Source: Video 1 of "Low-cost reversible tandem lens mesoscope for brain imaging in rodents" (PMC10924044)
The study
The authors build a widefield fluorescence mesoscope from machine vision lenses and a CMOS camera. Swapping the two lenses gives a large (CF1) or small (CF2) field of view. They test it on resolution targets, brain slices and living rodents.

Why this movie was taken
It is an in vivo test of CF1 (field about 12.6 × 10.5 mm) in a neonatal Sprague Dawley rat (P9–14), injected at P1 with AAV9 carrying jGCaMP7s under the synapsin promoter (calcium sensor, brighter when calcium rises). The head-fixed animal is under isoflurane and imaged from above through the intact skull, cleared with glue. No stimulus is described. Single panel: grey is the mean raw fluorescence; overlaid colour is the motion-corrected fluorescence change (DF/F), on a minimum-to-maximum scale not shown in these frames. Acquired at 10 Hz with 4 × 4 binning; 600 frames, 1 min. No clock or scale bar is visible in the frames shown.

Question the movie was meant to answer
Can CF1 record calcium signals across the cortex, and if so, where and when do they change?

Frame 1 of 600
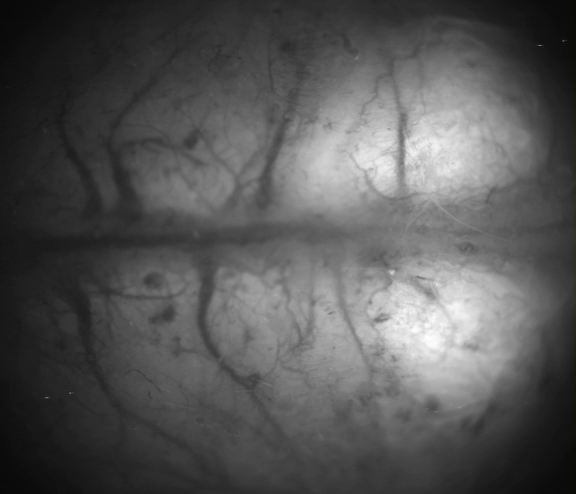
The dorsal cortex of a rat pup lies here under its cleared skull, with both hemispheres draining blood through bridging veins into what is probably the superior sagittal sinus along the midline. The vessels look dark because haemoglobin absorbs light, and because the blood itself carries no sensor.

Between the vessels, neurons express jGCaMP7s. When they fire, calcium enters through voltage-gated channels and synaptic receptors, and the sensor brightens, then fades more slowly than the spikes themselves. At this resolution each point pools many cell bodies, dendrites and axons, mostly superficial. At P9–14, cortical circuits are still being refined. Other work in neonatal rodents shows intermittent, spontaneous activity, local or spreading and sometimes bilateral, that helps shape connections; isoflurane generally damps it. With no stimulus described, the recording asks where and when such events arise.

At present no region shows a visible calcium rise: the fluorescence-change overlay is absent, leaving only the mean image. The two bright patches, one in each hemisphere toward the same end of the brain, are therefore not evidence of firing. They may reflect stronger sensor expression, clearer bone or uneven illumination. The cortex appears to be at baseline, although changes below the display threshold would be missed.

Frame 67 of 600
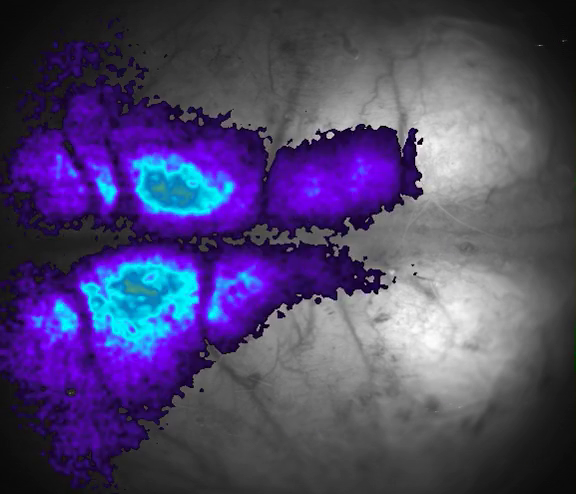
Neurons in both hemispheres are now active together, raising calcium across a broad stretch of medial cortex. The jGCaMP7s signal peaks in two roughly mirrored zones beside the midline, and weaker signal extends along each hemisphere and outward at the end opposite the bright patches. Those patches are still largely silent, supporting the view that resting brightness is not activity. Vessels interrupt the signal because blood absorbs light and carries no sensor, so these gaps need not separate active areas.

The event starts focally: one medial zone (hemisphere A) crosses threshold at 6.1 s and its mirror (hemisphere B) about 0.1 s later. By 6.6 s the leading front has run toward the bright patch, about 5 mm in 0.5 s if the field is 12.6 mm across. With no stimulus described, this is probably a spontaneous population wave, coupled by callosal axons or shared thalamic or brainstem drive. Isoflurane can itself produce such focal-onset, mirrored bursts, though in adult rats they cross a hemisphere in about 0.05 s (PMC7835516). The threshold, the slow sensor and 10 Hz sampling blur exact onsets.

Earlier, at 1.1–1.4 s, a patch in one bright region of hemisphere B crossed threshold, joined at 1.2 s by weak signal in neighbouring cortex. It spans hundreds of adjoining pixels, so it was probably a small one-sided event rather than threshold noise.

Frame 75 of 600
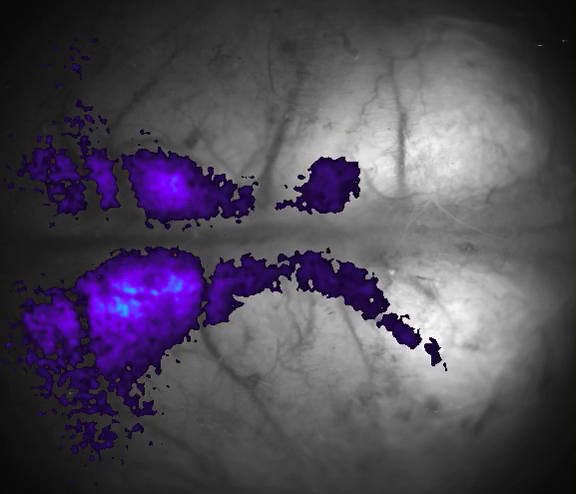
The bilateral event peaks and then subsides, as neurons stop firing together and pumps and exchangers clear their calcium. Within about 0.1 s, activity reaches further along both hemispheres and into the margins of the bright patches, so those regions are not entirely silent. Over the next 0.7 s it shrinks back to the medial zones where it was strongest. jGCaMP7s decays slowly, so much of this residual signal may outlast the spiking. The display cutoff makes the retreat look more abrupt than it is, and a haemodynamic or breathing contribution cannot be excluded.

The decline is not uniform. In the hemisphere with the stronger remaining signal, the medial strip breaks up, then reappears at about 7.3 s as a narrow, curved band that lengthens toward the bright patch. The opposite side only shrinks. Sensor decay alone cannot extend a signal, so this is probably renewed, one-sided activity, perhaps a weak wave along connected medial cortex. The hemispheres therefore seem only partly coupled.

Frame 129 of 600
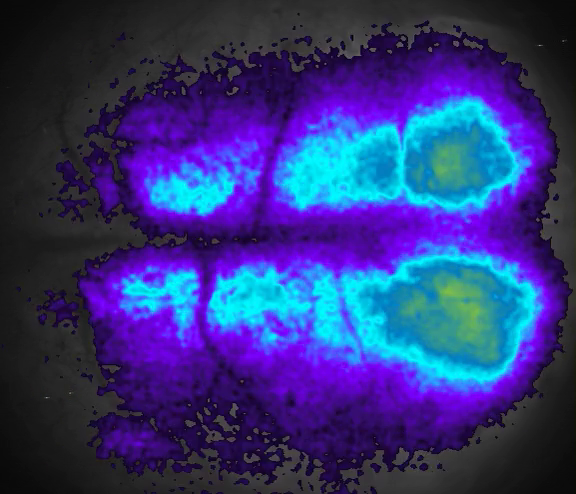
Neurons across most of the dorsal cortex of both hemispheres are now active in an event far larger than the first. The jGCaMP7s rise peaks in the bright patches, so their earlier silence was not poor responsiveness. Because DF/F corrects for resting brightness, strong expression alone cannot explain this, though background light may dilute signal elsewhere. Signal over the midline sinus is probably scattered from neighbouring cortex.

The first event did not simply fade. From 7.5 s the curved band in hemisphere B swells inside its bright patch, then breaks into two foci and lights the whole patch by 7.7 s, when the opposite patch also joins. Both peak near 8.0 s, as the medial zones go quiet, and fall below threshold by 9.0 s. This fits a wave that travelled along one side, then engaged its mirror through callosal or shared subcortical drive.

After about 3 s of quiet, the large burst starts focally. A speck at the outer part of hemisphere B's patch at 11.9 s grows into a strong core; hemisphere A follows 0.1–0.2 s later, and the medial zones are recruited only from about 12.4 s. Recruitment therefore runs from patches to medial cortex, the reverse of the first event. Quiet followed by a focal, spreading burst resembles isoflurane burst suppression (PMC7835516), but developmental spontaneous activity remains possible.

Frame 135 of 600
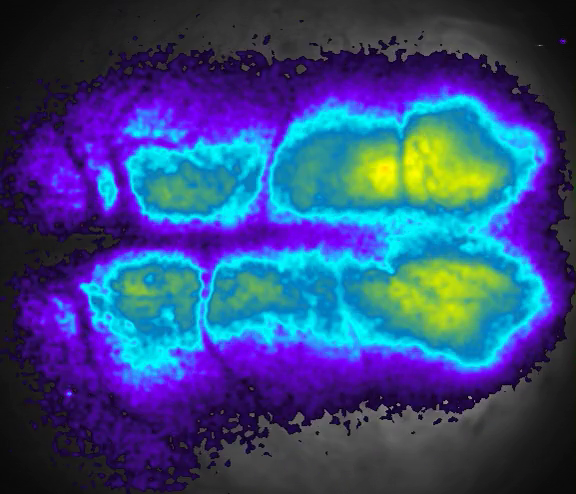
Neurons are still firing, and the burst is now recruiting cortex at the end opposite the bright patches. There, jGCaMP7s signal climbs in every frame in both hemispheres and reaches areas that were below threshold at 12.8 s. A rise lasting 0.6 s points to continued spiking rather than slow sensor decay.

The bright patches behave differently. Their signal dips slightly for about 0.2 s, then climbs beyond its earlier level. In one hemisphere the strongest activity now also lies across the vein from the patch, toward mid-cortex. This suggests a second volley within one burst, perhaps from recurrent cortical or thalamocortical excitation, overlapping a spread along each hemisphere. Both sides take part, so shared drive or callosal coupling remains plausible.

Lateral cortex loses signal as the medial zones gain it, then partly recovers. Activity may be redistributing, but breathing motion or changing blood absorption could also contribute, and weak signal near threshold exaggerates the retreat.

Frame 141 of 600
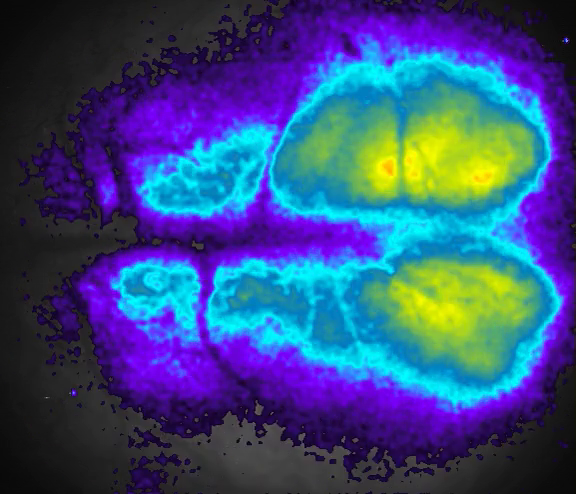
The burst peaks and then begins to subside at its core. From 13.4 to about 13.8 s, jGCaMP7s climbs most in hemisphere A, at sites on either side of a vein and a third farther into the patch. These sites intensify in place, suggesting strong local recurrent excitation or focused thalamic input rather than a travelling peak. The vein probably divides one active zone. The other hemisphere peaks at about the same time but more weakly, consistent with shared timing and unequal local gain.

By 14.0 s these cores and the opposite end of cortex have dimmed. In hemisphere A the active border still moves outward beyond the patch, while in hemisphere B the lateral border has already stopped or slightly retreated since 13.7 s. The outward shift is therefore one-sided. It could be late recruitment of lateral cortex, but the dim rim of the field brightens in the same frame, as it did about 0.7 s earlier, so rhythmic movement such as breathing may be responsible. The core's drop within 0.2 s is quick for slow jGCaMP7s; blood absorption or movement may contribute alongside reduced firing.

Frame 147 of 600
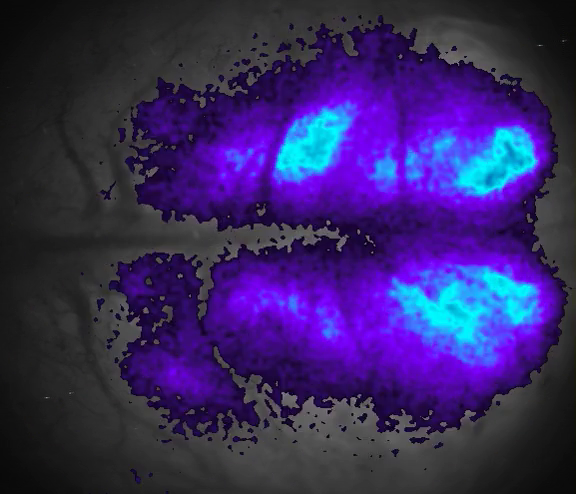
The burst is ending: neurons across both hemispheres stop firing together, and jGCaMP7s falls in nearly every frame from 14.0 to 14.6 s. Cortex opposite the bright patches loses its stronger signal first, and signal over the midline sinus drops out too, as expected if it was scattered light. Weak lateral signal spreads briefly in one hemisphere until about 14.3 s, then retreats, so the outward recruitment was short-lived.

The decay is uneven. In the hemisphere that peaked highest, the sites flanking the vein fade below two survivors, one in mid-cortex and one deep in the bright patch. The mid-cortical site was weaker at the peak, so initial height alone does not explain its persistence; its neurons probably kept firing longer. The opposite hemisphere keeps one broad zone, again showing shared timing with different local patterns.

Such a rapid, widespread fall seems fast for jGCaMP7s alone. Rising blood volume after the burst may be absorbing light as well, or breathing may contribute.

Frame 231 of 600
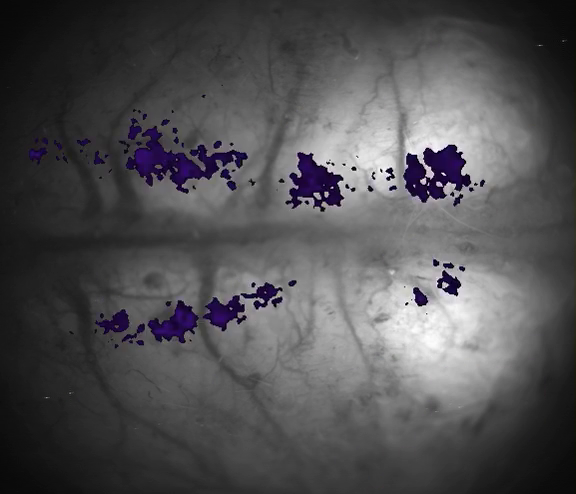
After the burst, the cortex falls quiet, then produces much smaller events. The last patches fade below the display threshold by about 15.2 s. In adult rats under isoflurane, burst-coupled oxygen rises peak about 3 s after burst onset (PMC8504408), close to this collapse, so blood absorption could add to reduced firing. In neonatal mice the sensory-evoked blood-volume response is small or slowed (PMC10352318), so this stays untested here. The pause may reflect synaptic depression or slow potassium currents, as proposed for burst suppression.

A weak, one-sided flicker appears at the outer part of hemisphere A's patch at 18.0 s. From 18.8 to about 20.1 s neurons are active at the outer far margin of both patches, more strongly in hemisphere B, while medial cortex stays silent. The signal swells twice and drifts outward, so this is a local wave rather than a single flash. Its mirrored position suggests paired sensory or thalamic drive, or callosal coupling. Faint specks follow at 20.4–20.5 s, including in medial cortex, and then nothing is visible until 23.0 s.

At 23.0 s weak activity appears along a parasagittal chain in each hemisphere, from the medial zones to the inner edges of the patches. Veins divide some of it. Both ends cross threshold within the same 0.1 s, so no travelling order is resolved. Bilateral medial cortex probably forms a recurring network, here active without the lateral zone.

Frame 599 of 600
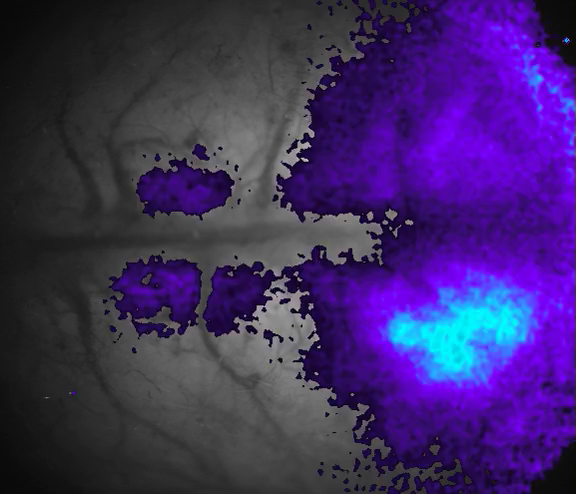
The cortex keeps cycling between quiet and population events, which start at different places. The 23.0 s chain strengthens along both hemispheres, then retreats to the medial zones and is gone by about 24.1 s. From then until 24.7 s lateral cortex of hemisphere B is active, with only a small counterpart opposite.

A second burst as widespread as the first then runs from 30.2 to 33.8 s. It begins at the outer part of hemisphere B's bright patch, engages hemisphere A about 0.3 s later, reaches the medial zones at 31.0 s and peaks near 31.8 s, strongest overall in B. At 37.2–38.0 s a briefer event arises almost at once along both hemispheres. Small events follow, including a mirrored one at the patches' outer parts from 46.3 s, stronger in A. At 49.9–51.5 s the order flips again: medial zones lead and the patches peak at 50.8 s. Shared subcortical drive with shifting local excitability could explain these varied starts.

The last event begins in hemisphere B's patch at 59.3 s, reaches A within about 0.2 s and the medial zones by 59.6 s. At 59.8 s the patches are already falling while the medial zones still rise, as expected of activity passing along cortex.

The rim of the field brightens every 0.8 s or so from 55.6 s, before this event, so signal there is probably breathing movement rather than firing. Signal over the sinus probably includes scattered light.

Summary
Neurons in this pup's cortex fire in intermittent, mostly bilateral population events separated by quiet. Each event raises calcium and brightens jGCaMP7s, which then fades as firing stops and calcium is cleared.

From baseline, medial zones beside the midline became active at 6.1 s, hemisphere A about 0.1 s before B, peaked at 6.7 s and shrank. Activity moved into the bright patches, B first, by 7.7 s and ended by 9.0 s. A burst then began in B's patch at about 12.0 s, reached the medial zones from 12.4 s, covered most of both hemispheres, peaked near 13.8 s and was gone by 15.2 s. Smaller events followed at the patches' outer margins (18.8–20.1 s), medially (23.0–24.1 s) and laterally in B (24.1–24.7 s). A second large burst ran from 30.2 to 33.8 s, a brief one at 37.2–38.0 s and another, starting medially, at 49.9–51.5 s. The last began in B's patch at 59.3 s and was passing to the medial zones as the recording ended.

Shared subcortical drive or callosal coupling probably aligns the hemispheres, while local circuits set amplitude. The activity could be developmental, isoflurane-driven or both; focal onsets with mirrored spread also occur in adult rats under isoflurane (PMC7835516), but cross the cortex faster there.

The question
Largely yes. CF1 recorded changing jGCaMP7s signal across much of dorsal cortex in both hemispheres through the skull, and resolved where each event began to about 0.1 s. Frame 1 shows baseline, frame 75 the medial event, frame 135 the widespread burst, frame 147 its decay and frame 599 a late event. Large veins interrupt the signal, and the distinct regional time courses argue against a uniform lamp or exposure change.

Limits remain. Areas are not identified, the DF/F scale is not shown, and changes below threshold are hidden. The field's rim pulses about every 0.8 s late in the recording, probably with breathing, so signal there is not safe evidence of firing. Blood absorption and scattered light could also contribute, so the signal cannot be equated with spiking.

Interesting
1. The stronger hemisphere changes. A was stronger at 13.8 s and 46.6 s; B at 18.9, 31.8 and 59.6 s. A fixed difference in expression or bone clarity cannot explain this alone; fluctuating excitability or input might. Fairly sure of the observation, from five events in one animal. Test: long recordings, with callosal or thalamic silencing.

2. The order of recruitment reverses. Events at 6.1 and 49.9 s ran from the medial zones to the patches; those at 12.0, 30.2 and 59.3 s ran from the patches to the medial zones; that at 37.2 s arose along the whole axis within about 0.2 s. Cortex therefore probably has more than one initiation site, or subcortical drive varies. Moderate to high confidence in the order, low in the cause. Test: faster imaging over many events, with electrodes at both ends.

3. The first large burst collapses quickly, from strong signal at 14.0 s to below threshold by 15.2 s. Blood volume rising after firing may absorb light: in adult rats burst-coupled oxygen peaks about 3 s after onset (PMC8504408), but neonatal responses are weaker or slower (PMC10352318). Low confidence. Test: interleaved haemoglobin reflectance imaging, GFP-only controls and respiration recording, while varying isoflurane.

